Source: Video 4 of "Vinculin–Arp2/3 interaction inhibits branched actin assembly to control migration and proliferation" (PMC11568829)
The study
Vinculin is a protein of cell adhesions that links them to actin filaments and also binds the Arp2/3 complex, which nucleates branched actin. The authors compare human MCF10A mammary epithelial cells that have no vinculin (knock-out, KO) with cells in which both vinculin alleles carry the point mutation P878A, which impairs Arp2/3 binding (knock-in, KI), to test what this interaction does.

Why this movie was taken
It compares actin dynamics in membrane protrusions. Three panels, left to right: parental MCF10A, KO (clone KO2) and KI, each transiently transfected with mCherry-actin (shown in grey) and plated on fibronectin-coated glass. Live TIRF-SIM imaging; 21 frames, 2 s apart, printed clock 0 to 40 sec. Scale bar 2 µm. The yellow boxes appear to mark the regions used for kymographs, as in the matching figure. The caption cites Fig 3, but the text and content match Fig 4.

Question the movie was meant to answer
Do the movement of the cell edge and the movement of actin behind it differ between parental, KO and KI cells, and if so how?

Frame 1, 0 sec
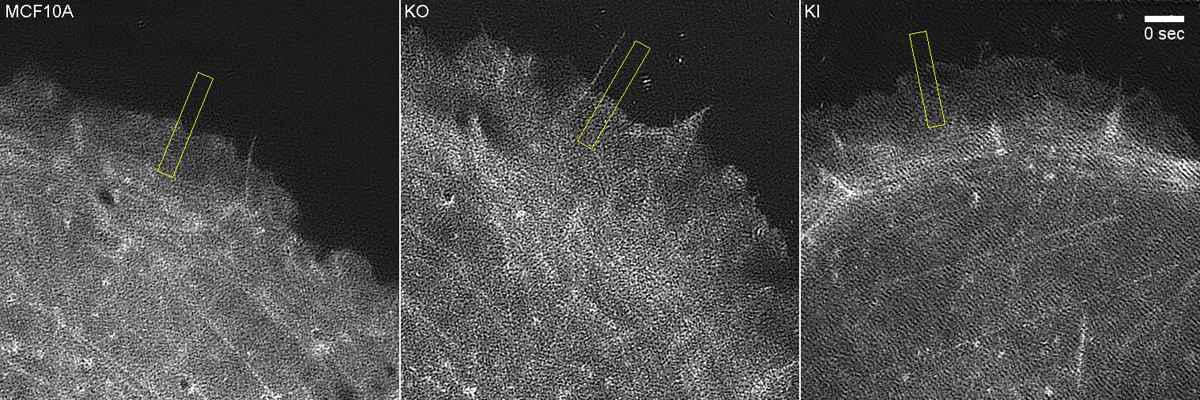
Each of these mammary epithelial cells pushes a thin actin sheet, the lamellipodium, over fibronectin. In lamellipodia generally, Arp2/3 nucleates branched filaments whose growing ends press on the membrane. Polymerisation is spent partly on advancing the edge and partly on driving the network rearward, helped by myosin pulling further back. Integrin adhesions can act as a clutch that resists this flow. Vinculin strengthens that link, and its binding to Arp2/3 might also tie adhesions to branched actin assembly. KO cells lack both functions, whereas the P878A KI impairs Arp2/3 binding in a vinculin that is still present, so comparing edge advance with actin flow can help separate them.

At 0 s mCherry-actin shows all three cells spread, with scalloped, protrusive fronts. The parental cell has a fairly even actin sheet with faint bundles behind it and a spike at the edge. The KO edge carries thin filopodium-like spikes, and a concave stretch runs up to a pointed one, perhaps membrane under tension between protruding points. In the KI cell, a dimmer lamellipodium lies ahead of a dense actin arc, with short bundles projecting forward from it, probably a lamellipodium–lamella boundary where contractile bundles gather. One cell per genotype and one still frame cannot assign these differences to vinculin, or reveal flow.

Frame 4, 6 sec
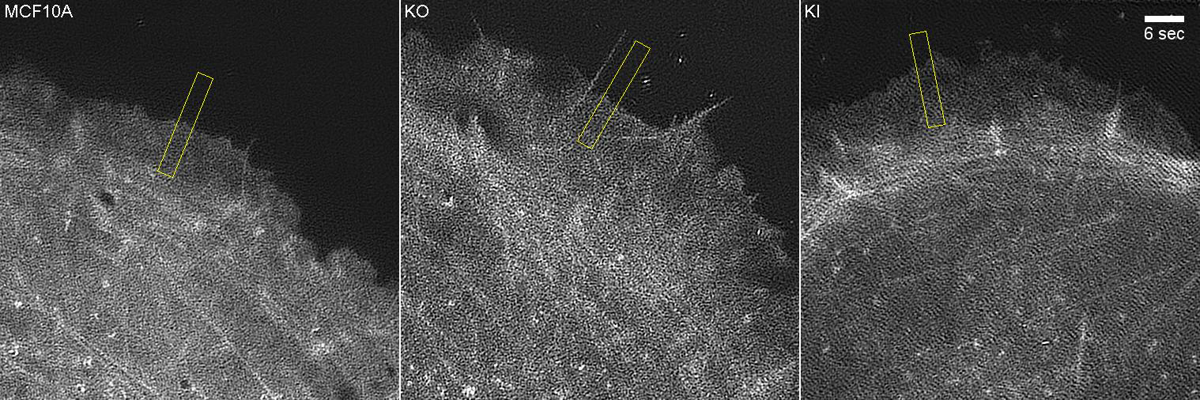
Actin assembly is most visible in the vinculin-null cell's pointed spike, which lengthens steadily by roughly 1 µm in 6 s. Two much shorter spikes, one on the concave edge and one beyond the long spike, are clear by 2–6 s and do not lengthen. In filopodia generally, growth this fast comes from elongation of bundled filaments at the tip, often by formins or Ena/VASP, so it need not reflect Arp2/3 activity.

Just behind the concave edge, a thin bundle lying parallel to the membrane drifts about 0.25 µm inward, while the membrane ahead moves 0–0.3 µm forward depending on position. That suggests rearward flow in which much of the new polymer pushes the network back instead of advancing the membrane, although a single structure over 6 s is thin evidence.

The other two cells advance as well. The parental sheet climbs about 0.5 µm up its edge spike, whose exposed tip kinks sideways by 4 s, and it gains about 0.35 µm within the boxed stretch. The KI lamellipodium moves forward about 0.4–0.6 µm along part of its front, while the arc and projecting bundles behind it hold their places, perhaps because they are anchored to adhesions. Sheet advance is therefore not greater in the vinculin-null cell in this interval; its long spike is what stands out.

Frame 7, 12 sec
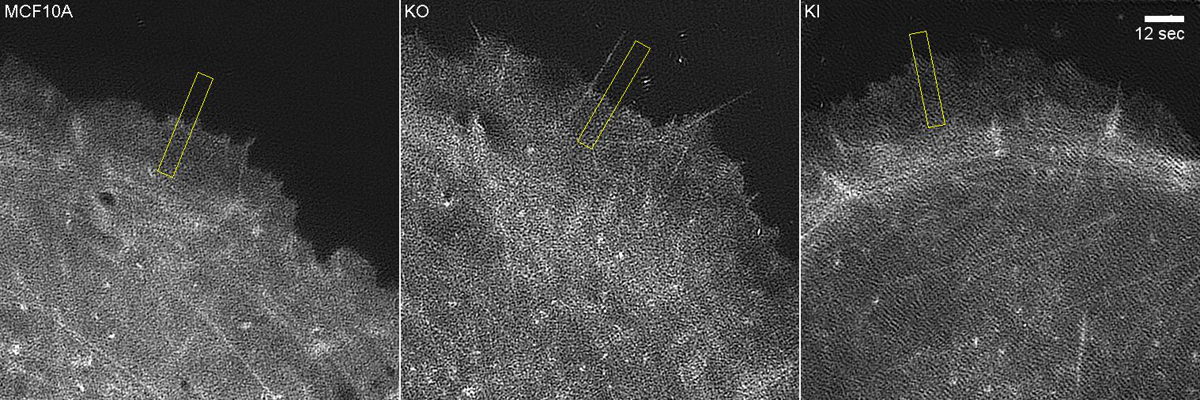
The vinculin-null cell keeps putting polymer into the tip of its pointed spike, which lengthens by about another 1 µm in 6 s, so elongation has not slowed. The two short spikes nearby persist without further growth. Tip assembly is therefore probably controlled spike by spike, by local elongation factors, rather than by a cell-wide change. On the far side of the long spike the sheet fills a deep notch by about 0.8 µm, probably by branched assembly, so membrane advances there while the concave side stays slow.

Behind the concave edge, the thin bundle parallel to the membrane drifts inward by roughly another 0.2 µm, while the deepest membrane ahead gains only 0.1–0.2 µm. Fine actin texture moves rearward too, and not only in this cell: over the first 12 s it runs at about 2 µm/min in both the parental and KO lamellipodia, and at about 1 µm/min in the KI. The KI value is least certain, because fixed imaging texture in a dim sheet pulls it toward zero. Flow under a slow edge is thus no sign, by itself, of a clutch weakened by vinculin loss.

In the parental cell, the sheet rises further around the edge spike while the spike's tip stays put, leaving a toothed stretch. The KI lamellipodium advances strongly in the boxed stretch, by about 0.5 µm, ahead of projecting bundles that hold their positions.

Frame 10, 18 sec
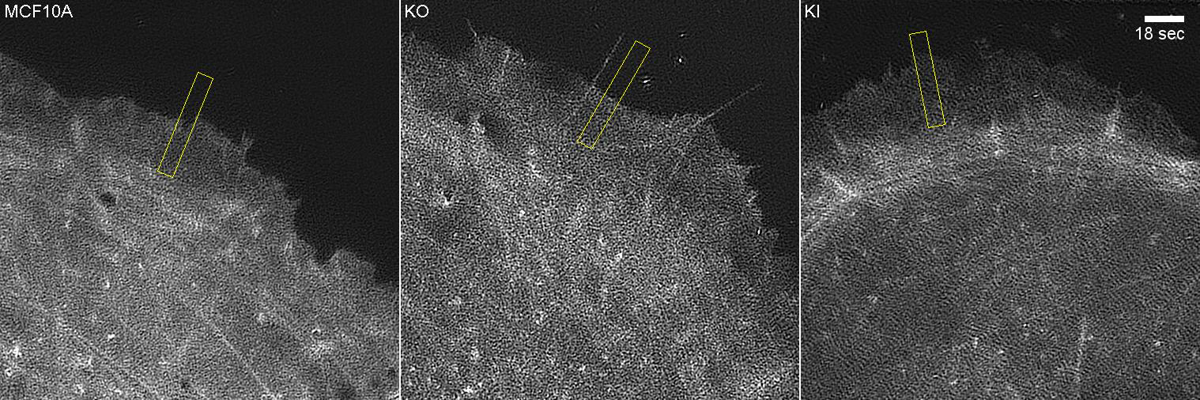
The vinculin-null cell now advances membrane where it had been nearly stationary. The concave stretch beside the pointed spike fills forward by roughly 0.3–0.5 µm and flattens, beginning to absorb the short spike on it, and the sheet probably gains branched network between protruding points as the parental sheet did earlier. The bundle behind this edge still drifts inward by about 0.2 µm, growing fainter, so membrane and bundle separate in opposite directions. Assembly therefore seems to feed advance and rearward flow together, and the advance need not mean a better-engaged clutch: faster polymerisation or lower local membrane tension could also produce it.

The long spike lengthens by only about 0.5–0.7 µm, slower than before. Waning tip elongation is likely, although rearward movement of the shaft could also cut net growth. Beyond it a new thin spike emerges from the sheet at 14–16 s and projects about 1 µm by 18 s, so bundled assembly starts at one site as it slows at another.

The parental sheet has nearly overtaken its spike, leaving two short tips at the edge. The KI lamellipodium reaches its furthest forward position in the boxed stretch, and its flank surges by nearly 0.9 µm in one place, while the arc and projecting bundles stay largely in place.

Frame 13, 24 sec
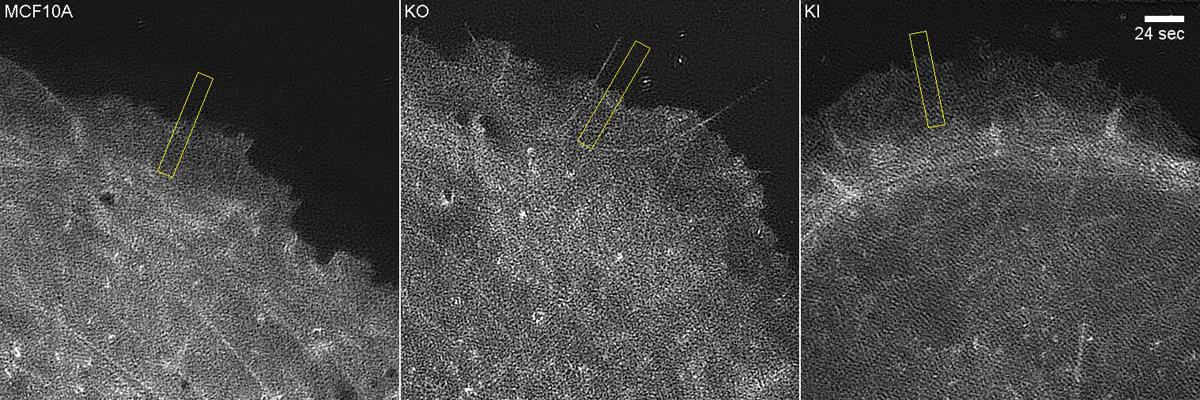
The vinculin-null cell continues to extend membrane between its protruding points. The formerly concave stretch beside the long spike advances another 0.4–0.6 µm over the part nearest the spike and now bulges slightly outward, fitting continued branched assembly there. Behind it the bundle, faint but continuous, forms an arc running toward the spike's base. It drifts inward by roughly 0.2 µm, and the gap between bundle and edge keeps widening as protrusion and rearward flow continue together. Flow at about this rate accompanied both a stalled and an advancing edge, so a change in assembly or membrane load could explain the switch better than a stronger clutch.

The long spike gains only about 0.4–0.5 µm, while the newer spike beyond it extends by a similar amount. The short stub further along has been absorbed as the sheet advances around it.

The KI lamellipodium is now doing two things at once: it retracts slightly in the boxed stretch, yet surges forward by about 0.7 µm as a pointed corner beside a projecting bundle that stays put. The parental spike is fully absorbed into its sheet, which changes little elsewhere. Actin texture in the lamellipodium moves rearward in all three cells from 12 to 24 s, at about 1.6 µm/min in the parental, 2 in the KO and 1 in the KI cell, the last probably an underestimate.

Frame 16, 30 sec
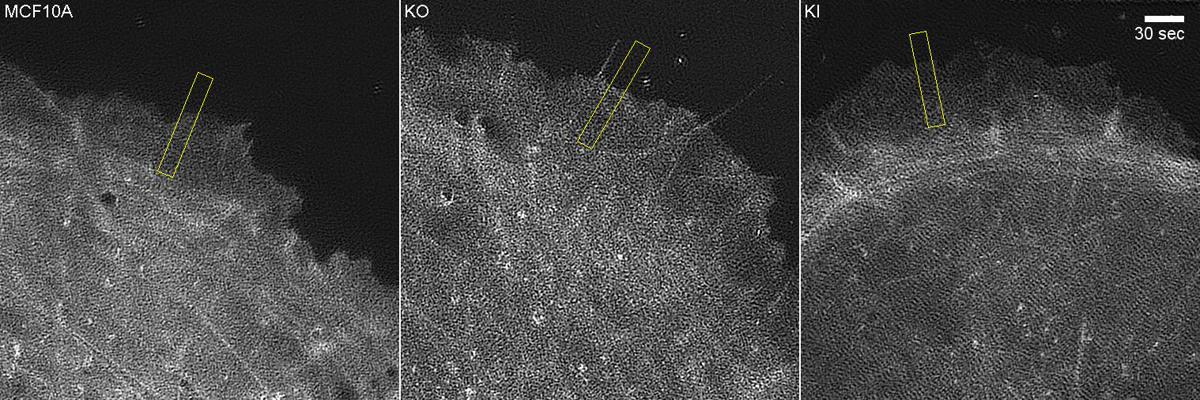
The vinculin-null cell now advances its membrane on both sides of the long spike. Beyond it, the sheet gains roughly 0.4 µm and begins to enclose the newer spike, whose shaft remains visible within the sheet and whose tip extends by about 0.7 µm. The formerly concave side fills another 0.3–0.5 µm, unevenly, while membrane at the long spike's base hardly moves. Branched assembly probably drives this broader advance.

The long spike gains at most 0.2–0.3 µm, so net tip elongation has nearly stalled just as the sheet advances. Because the newer spike is still growing nearby, a general shortage of actin monomers is a poor explanation, and loss of elongation factors at this one tip is more likely.

Behind the sheet, the arc drifts inward by about 0.2 µm and its shape runs into the long spike's shaft. Rearward flow thus persists during protrusion without speeding up.

In the parental cell a new spike emerges at 28–30 s from a corner of the sheet, just ahead of where the earlier spike was absorbed, as the sheet there advances about half a micrometre. In the KI cell the protruding corner sweeps along the edge to the projecting bundle, advancing about 0.8 µm beside it, while the boxed stretch keeps retracting.

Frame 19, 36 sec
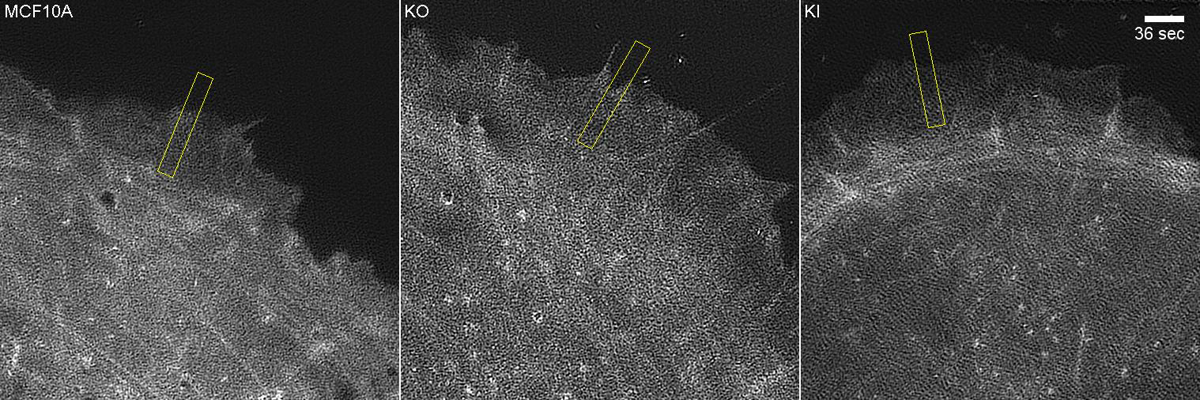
The vinculin-null cell keeps its strongest advance in the sheet alongside the newer spike, extending about 0.8 µm along the shaft into a pointed web while the membrane just beyond it lags as a notch. Branched assembly probably fills in along the bundle, which supports the membrane as it goes. The formerly concave stretch gains only about 0.1 µm close to the long spike but 0.35–0.4 µm further away, so the zone of protrusion has shifted along the edge.

The long spike no longer grows appreciably. It swings a few degrees toward its neighbour, after 32 s, carrying its tip sideways by about 0.6–0.8 µm. A shaft without firm attachment to fibronectin, moved by flow or reshaping at its root, could pivot like this. The arc behind the edge is faint but still creeps inward by about 0.2 µm.

The new parental spike lengthens by about 0.8 µm, close to the early rate of the KO spike, so fast tip growth is not peculiar to vinculin loss. The KI sheet forms a sharp, overhanging corner that encloses the thin spike ahead of a projecting bundle, while that bundle stays in place and the sheet nearby recedes slightly. Protrusion in the KI cell therefore travels from place to place with retraction behind it.

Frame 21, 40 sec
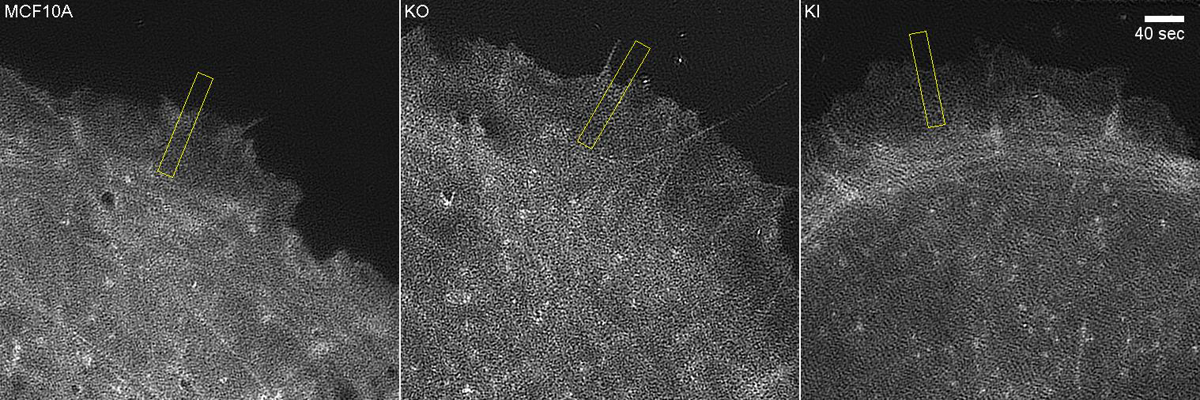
Tip elongation stays paused in the vinculin-null cell's long spike, which keeps its length and new angle, but the sheet has not stopped. The formerly concave side gains another 0.1–0.25 µm along most of its length, and the pointed web along the newer spike runs up to the limit of the field, so its further advance cannot be judged. The arc behind the edge, faint but traceable, lies about 0.15 µm further inward. Its drift over the movie, roughly 2 µm/min, persisted whether the membrane ahead stalled or advanced, so assembly and membrane load probably set when this edge moves.

The parental sheet advances locally, leaving a small tooth with a shallow notch beside it, while its new spike holds. The KI edge shows little net gain, and its arc and projecting bundles stay largely in place.

Rearward movement of actin texture is present in all three lamellipodia from 24 to 40 s: about 2.2 µm/min in the KO, 1.4 in the parental and 1 in the KI cell, where fixed imaging texture makes the value a likely underestimate. The KO cell thus has both the largest advance and the fastest flow, which a weaker clutch alone would not give; it also implies more assembly. Whether genotype sets these differences needs kymographs from many cells.

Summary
A lamellipodium advances when actin assembly at its edge exceeds the network's rearward slippage. In other cells, myosin pull helps drive this slippage and integrin adhesions resist it. In these three mCherry-actin cells, edge activity was local and intermittent, while rearward flow was present throughout.

The vinculin-null cell changed most. One spike grew about 1 µm per 6 s until 12 s, then slowed and nearly stalled by 30 s. The deepest concave membrane beside it stayed almost still until 12 s, then filled forward to the end. Behind it, a thin bundle drifted inward throughout, at roughly 2 µm/min, so rearward movement accompanied both stalled and advancing membrane. A second spike emerged at 14–16 s, and from 30 to 36 s the sheet spread along it while the long spike swung sideways.

The parental sheet climbed and absorbed its first spike by about 24 s, and a new spike grew from a nearby corner after 28 s. The KI lamellipodium advanced about 0.6 µm in its boxed stretch by 18 s and then drew back as far or further, while a protruding corner swept along another part of the edge. Its dense arc and projecting bundles held position. Branched assembly probably drove the sheet advances, but Arp2/3 was not imaged.

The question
Yes for these three cells, but not for the genotypes. Edge: by 36 s the KO had gained about 12 µm² of sheet, the parental about 4.5 µm², and the KI almost none, because its local advances were matched by retractions. Flow: fine actin texture moved rearward behind the edge in all three, at about 2 µm/min in the KO (2.4 near the long spike, 1.5 on the other side), 1.6 in the parental and 1 in the KI. The KI figure is probably low, since its sheet is dim and fixed imaging texture pulls the estimate toward zero, and the spread within the KO cell overlaps the parental value. All lie within the 0.5–7 µm/min reported for lamellipodia of other cells (PMC2535565). A weaker clutch alone would give faster flow but less advance; the KO cell shows more of both, which implies more assembly at its edge. In the KI cell both are low. One cell per genotype cannot assign these differences to vinculin or its Arp2/3 binding, and kymographs from many cells are needed.

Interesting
1. Sheets fill in beside existing spikes in the parental (0 to 24 s), KO (24 to 36 s) and KI (18 to 36 s) cells. Spikes may support membrane or seed branched assembly. I am fairly sure of the sequence, but not the cause. Image Arp2/3 with a filopodial tip marker, then acutely inhibit Arp2/3 or formins.

2. The KO arc meets the root of the long spike, and from about 28 s the two look like one bent bundle. The spike's root may be swept rearward and folded into the arc, as laterally moving filopodia are in melanoma cells, where they gather myosin II (PMC2910478); this could also explain the swing. Confidence is moderate to low, since overlap would look similar. Photoactivate actin in the shaft and track it, with and without myosin II inhibition.

3. The KI arc and projecting bundles persist while the sheet ahead flows rearward, advances and retracts. P878A vinculin may still anchor bundles without normal Arp2/3 binding, and poor coupling to branched assembly might make protrusions short-lived. The stability and the retraction are clear, but the cause is speculative. Co-image paxillin and vinculin, and compare protrusion lifetime in many matched cells of each genotype.

